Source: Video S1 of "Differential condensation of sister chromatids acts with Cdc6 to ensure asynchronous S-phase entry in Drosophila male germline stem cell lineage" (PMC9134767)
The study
The authors image histones, chromatin and replication proteins in germline stem cells (GSCs) of the adult Drosophila testis. A GSC divides to give one GSC, beside the hub, and one gonialblast (GB), away from it. Symmetrically dividing spermatogonia are the comparison.

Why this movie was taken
It is part of the measurements of total histone through GSC division, made without cell-cycle arrest or drug. Grey shows a fluorescently tagged histone H3 transgene (eGFP according to the main text; the methods also mention mCherry), driven in early germ cells by nanos-Gal4. The companion GSC movies of H4 and H2A could look similar. It is live spinning-disc imaging of a dissected testis. Yellow asterisk: hub. Dashed orange outlines and green and red circles are the authors' drawings, not explained in the available text. The printed clock runs from -30 to 05, probably minutes (unit and time zero not stated). The scale bar is probably 5 µm, as in the related figure.

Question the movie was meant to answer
How is total histone H3 distributed between the two sets of sister chromatids when a GSC divides?

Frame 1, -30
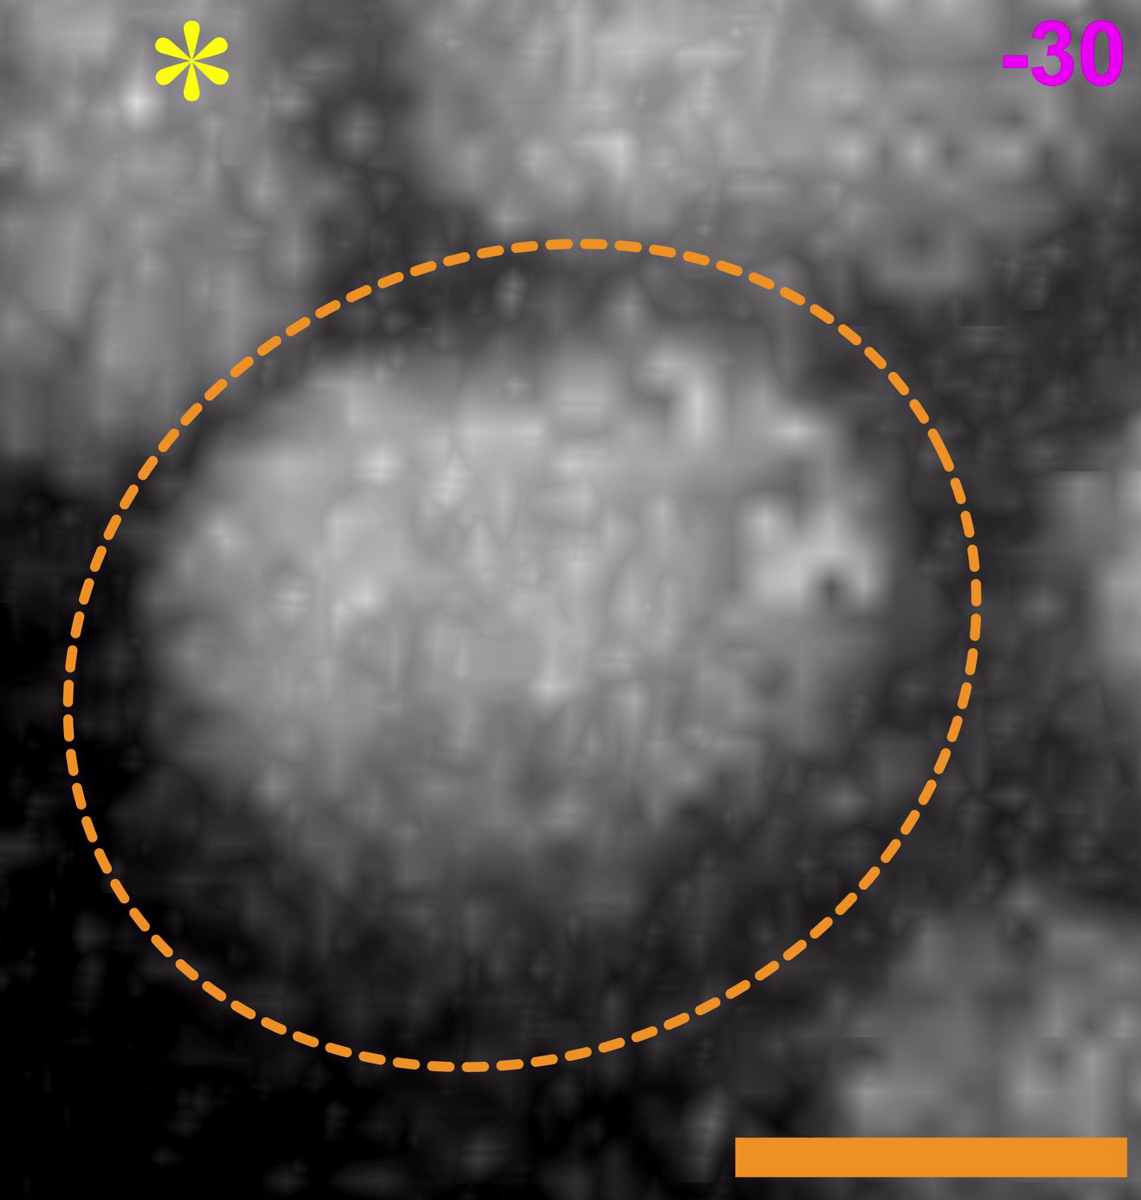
A male germline stem cell (GSC) sits in its niche at the testis tip, beside the hub (asterisk). From other work, hub signals, including the JAK-STAT ligand Upd, together with adhesion to hub cells, maintain the stem cell state. The GSC usually orients its spindle perpendicular to its junction with the hub [PMC2930853], so that one daughter stays at the hub while the other is displaced and becomes a gonialblast. Earlier studies from this group found that old H3 goes preferentially to the stem cell side and newly made H3 relatively to the gonialblast side; another group reports symmetric H3 segregation, and the matter is disputed [PMC12993950, PMC12993947]. The tagged H3 here does not separate old from new; it follows the total pool, asking whether the two sister chromatid sets carry equal amounts of H3 or one carries more.

The GSC is still in interphase or at most very early prophase, most probably late G2, since G1 is very short in these cells [PMC4391501]. H3 fills one broad, oval nucleus, about 9 by 6 µm if the bar is 5 µm, and the surrounding cytoplasm is much dimmer, as expected for histone held in chromatin. No separate chromosomes or metaphase plate are visible. Denser patches are scattered through the nucleus, most of them in its hub-facing half, with one clump at a lateral edge; they could be heterochromatin or the start of condensation, and one coarse frame cannot decide. H3-positive nuclei nearby are probably other early germ cells.

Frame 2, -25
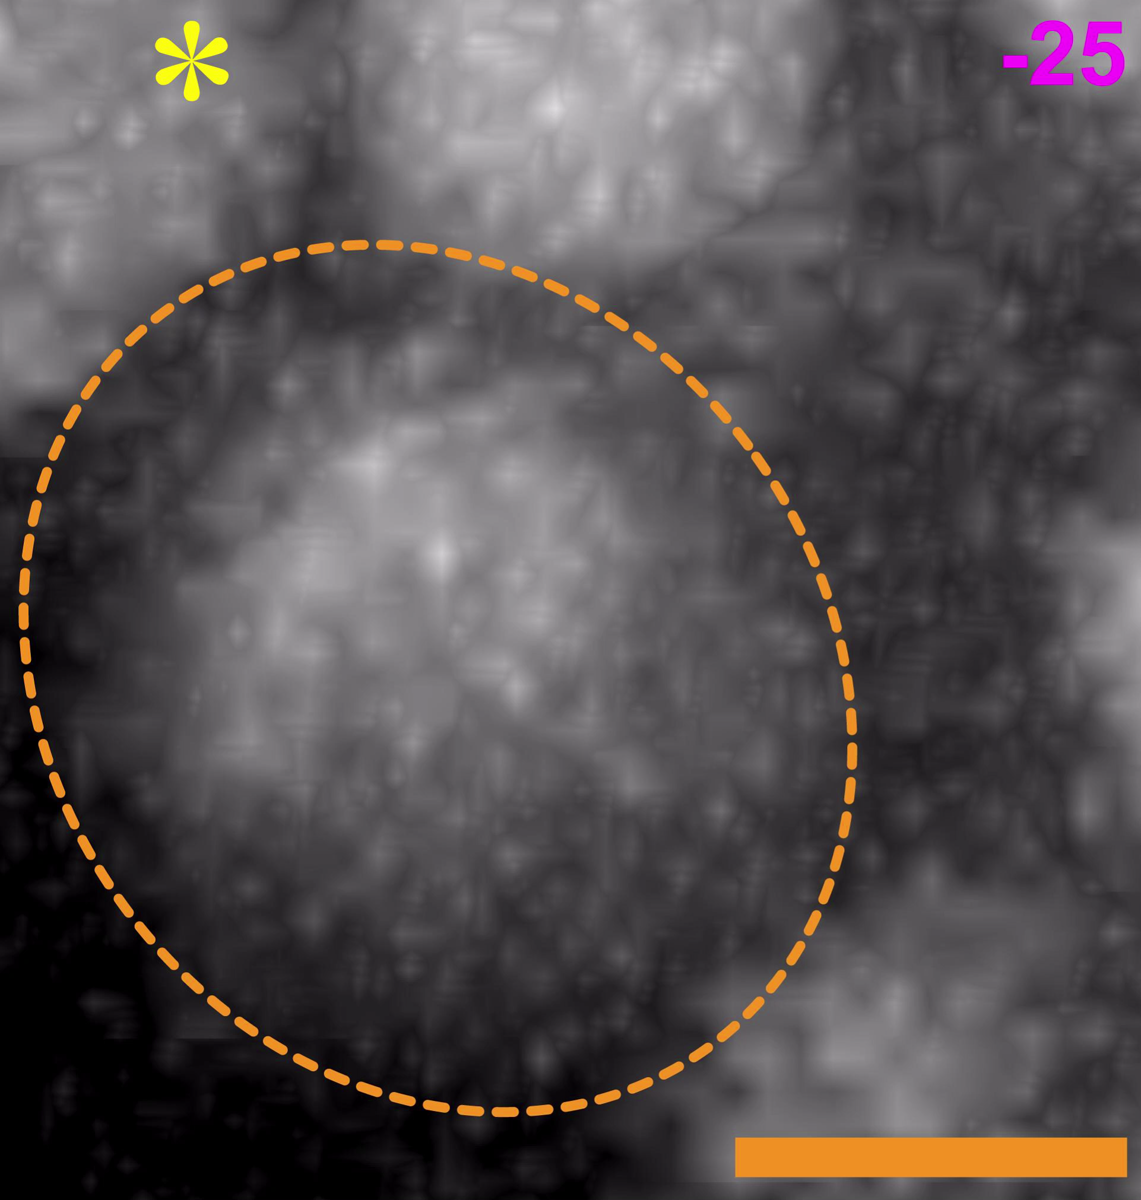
The GSC has not visibly entered mitosis: its H3 still forms one diffuse mass, with no separate chromosomes or plate, so late G2 or the very start of prophase remains most likely. The mass now occupies a smaller area, still toward the hub-facing side of the cell: about 6 µm across if the bar is 5 µm, down from about 9 by 6 µm. It is dimmer and grades into a faint haze on the far side.

Neighbouring nuclei stay about as bright, so general bleaching does not explain the loss. Two processes could be acting together. Chromatin drawing together at mitotic entry would shrink the area but should brighten it; a nucleus that turned or shifted in depth, and is now cut nearer its edge, would be both smaller and dimmer. The dimming favours some depth change, and the contraction may be partly real. H3 leaking through an opening nuclear envelope would give haze too, but there is no envelope marker to test this.

The dense patches seen at -30 have not become brighter, growing structures, which weakens the idea that they marked steady condensation. This dimming should not be read as histone loss.

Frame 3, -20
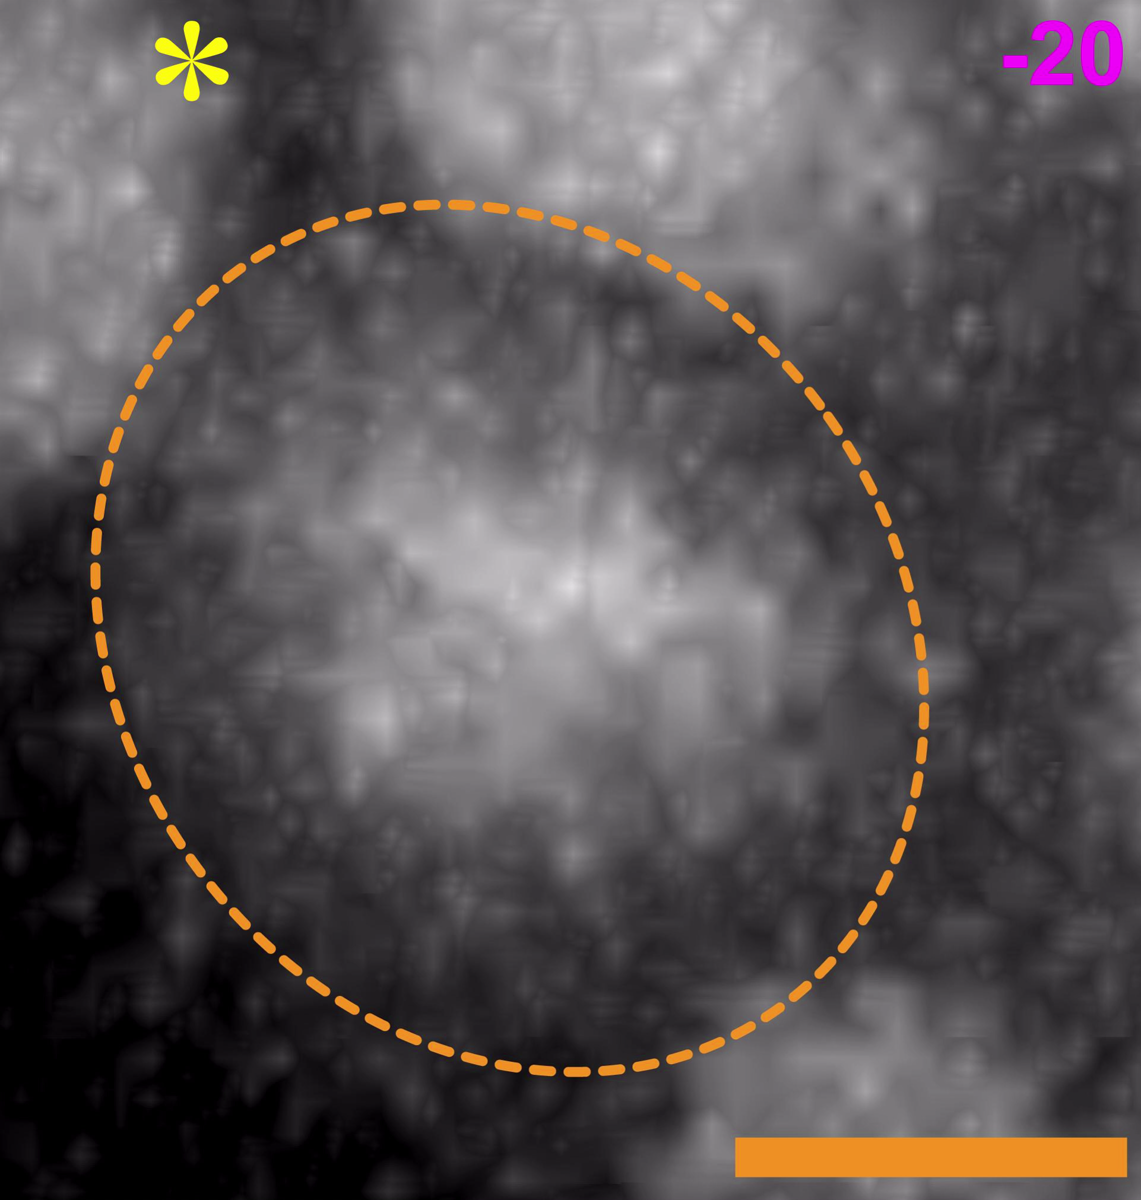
The GSC is now probably in prophase, with its chromatin beginning to condense. H3 has drawn into a more compact, ragged mass near the middle of the cell, about 5-6 µm across if the bar is 5 µm. Its brightest part is an irregular band on the hub-facing side, with uneven clumps behind it. The last note set brightening as the test for condensation: gathering chromatin packs more nucleosomes into each volume, so a smaller and brighter mass fits better than a nucleus merely cut near its edge. A depth shift could still contribute, because the whole cell has also moved by about 1 µm, judged from the drawn outline.

The band is too broad and ragged to call a metaphase plate, and no sister sets have separated. Faint H3 haze surrounds the mass and the cytoplasm is brighter than at -30, but without an envelope marker this cannot show whether the nucleus has opened.

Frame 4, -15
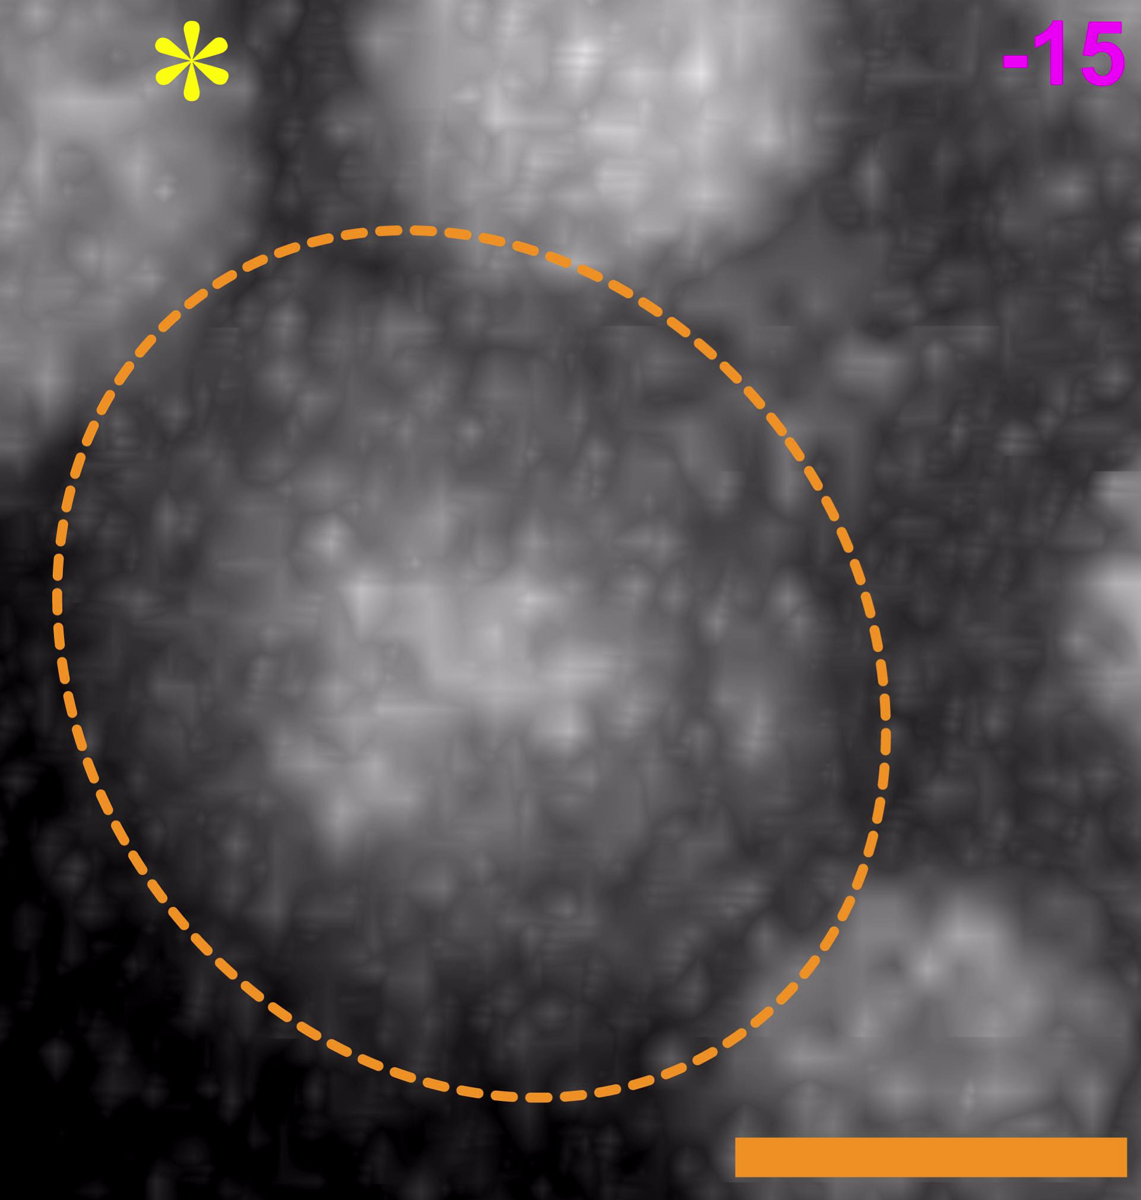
The GSC probably remains in prophase or is nearing prometaphase, with its chromatin still gathering but not aligned. The brightest H3 now occupies a smaller, lobed mass, roughly 5 µm across if the bar is 5 µm. The broad band has given way to a central clump and a lobe lying mostly to the side, at about 70° to the line from the hub, with a weaker patch toward the opposite side that may be chromatin not yet drawn in. Condensin-driven compaction is a likely cause, but the mass has not brightened, and it has shifted within the cell, so a change in depth or rotation could explain part of the shrinkage. The evidence for condensation is therefore weaker than at -20.

Dim H3 signal spreads through much of the cell around the mass. It could be unbound histone released as the envelope becomes permeable, or out-of-focus chromatin. Neighbouring nuclei remain bright, which argues against general bleaching. There are still no separated sister sets, so H3 partitioning cannot yet be judged.

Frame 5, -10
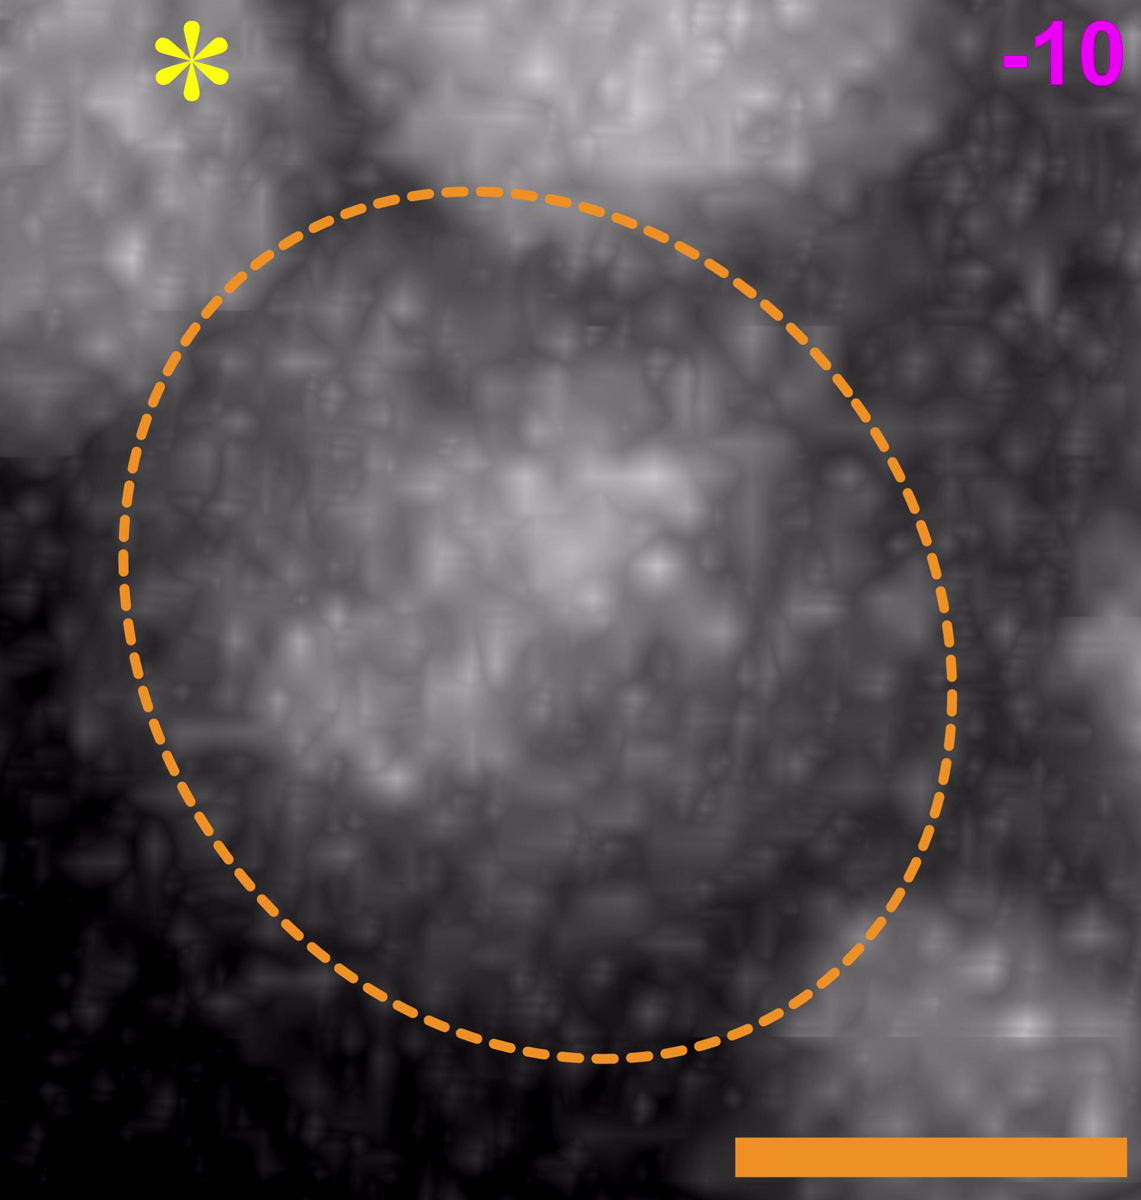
The GSC is probably in late prophase or prometaphase, its condensed chromatin being repositioned but not yet aligned. H3 has opened from the compact mass at -15 into a ragged band about 7 µm long if the bar is 5 µm, with a brighter clump and a dimmer, broken lobe joined by weaker signal. The two have moved about 1 µm further apart and have not clearly brightened, so compaction was not steady over this interval. Microtubules attaching to kinetochores and pulling chromosomes could do this, but there is no spindle marker, and rotation or depth change remains possible; the whole cell shifted by about 1 µm, judged from the drawn outline.

The band lies roughly across the hub-to-far axis, at about 75°, as expected for a plate whose spindle points toward the hub. Being unequal by more than twofold, still connected and arranged crosswise, the two masses are unlikely to be separating sister sets, so their brightness difference says nothing about H3 partitioning.

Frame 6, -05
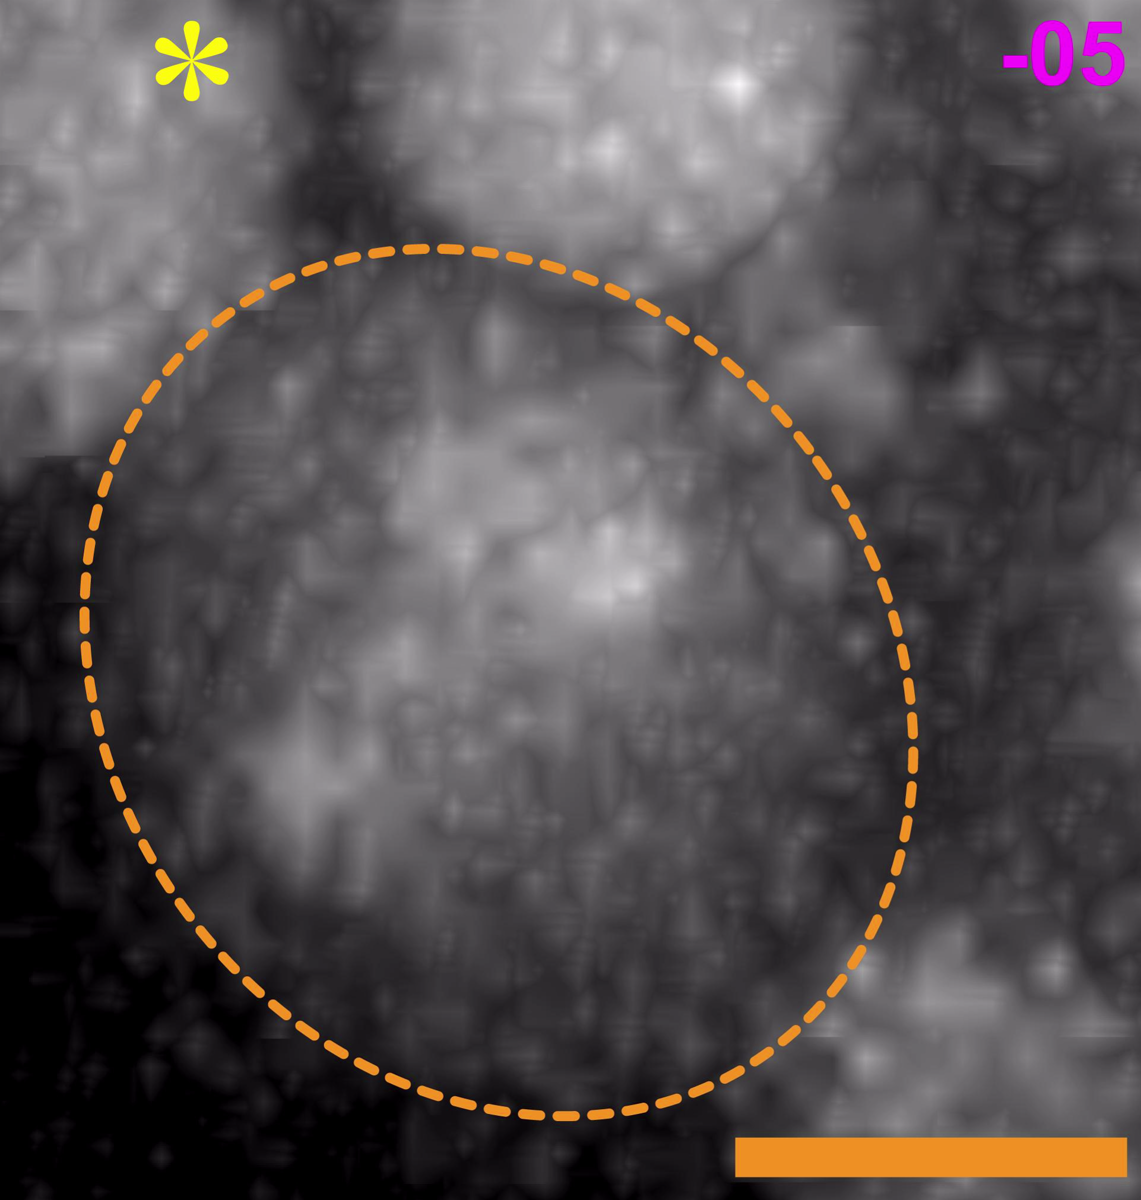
The GSC's chromatin is more widely scattered, and the cell is most probably still in prometaphase. The larger, brighter H3 mass is a bar about 4 µm long (if the bar is 5 µm), slightly nearer the hub. The smaller, dimmer one now lies close to the opposite edge of the cell, with a weak clump between them. Their centres are about 4 µm apart, up from about 3 µm at -10. Unbalanced pulls on chromosomes not yet attached to both poles could spread them like this, but no spindle or kinetochore is labelled, and tilt or a change of depth could also widen the gap.

A bar lying across the line between two separating masses can look like anaphase, and five-minute sampling could miss a plate. The balance is against it. The larger mass carries at least three times the displayed H3 of the smaller after background is removed, whereas sister sets hold equal DNA and the total-H3 difference reported for telophase GSCs is only 30-40% [PMC9640340]. The two also lie crosswise to the hub axis, at about 72°, and chromatin still lies between them. Their unequal brightness therefore cannot be read as unequal H3 inheritance.

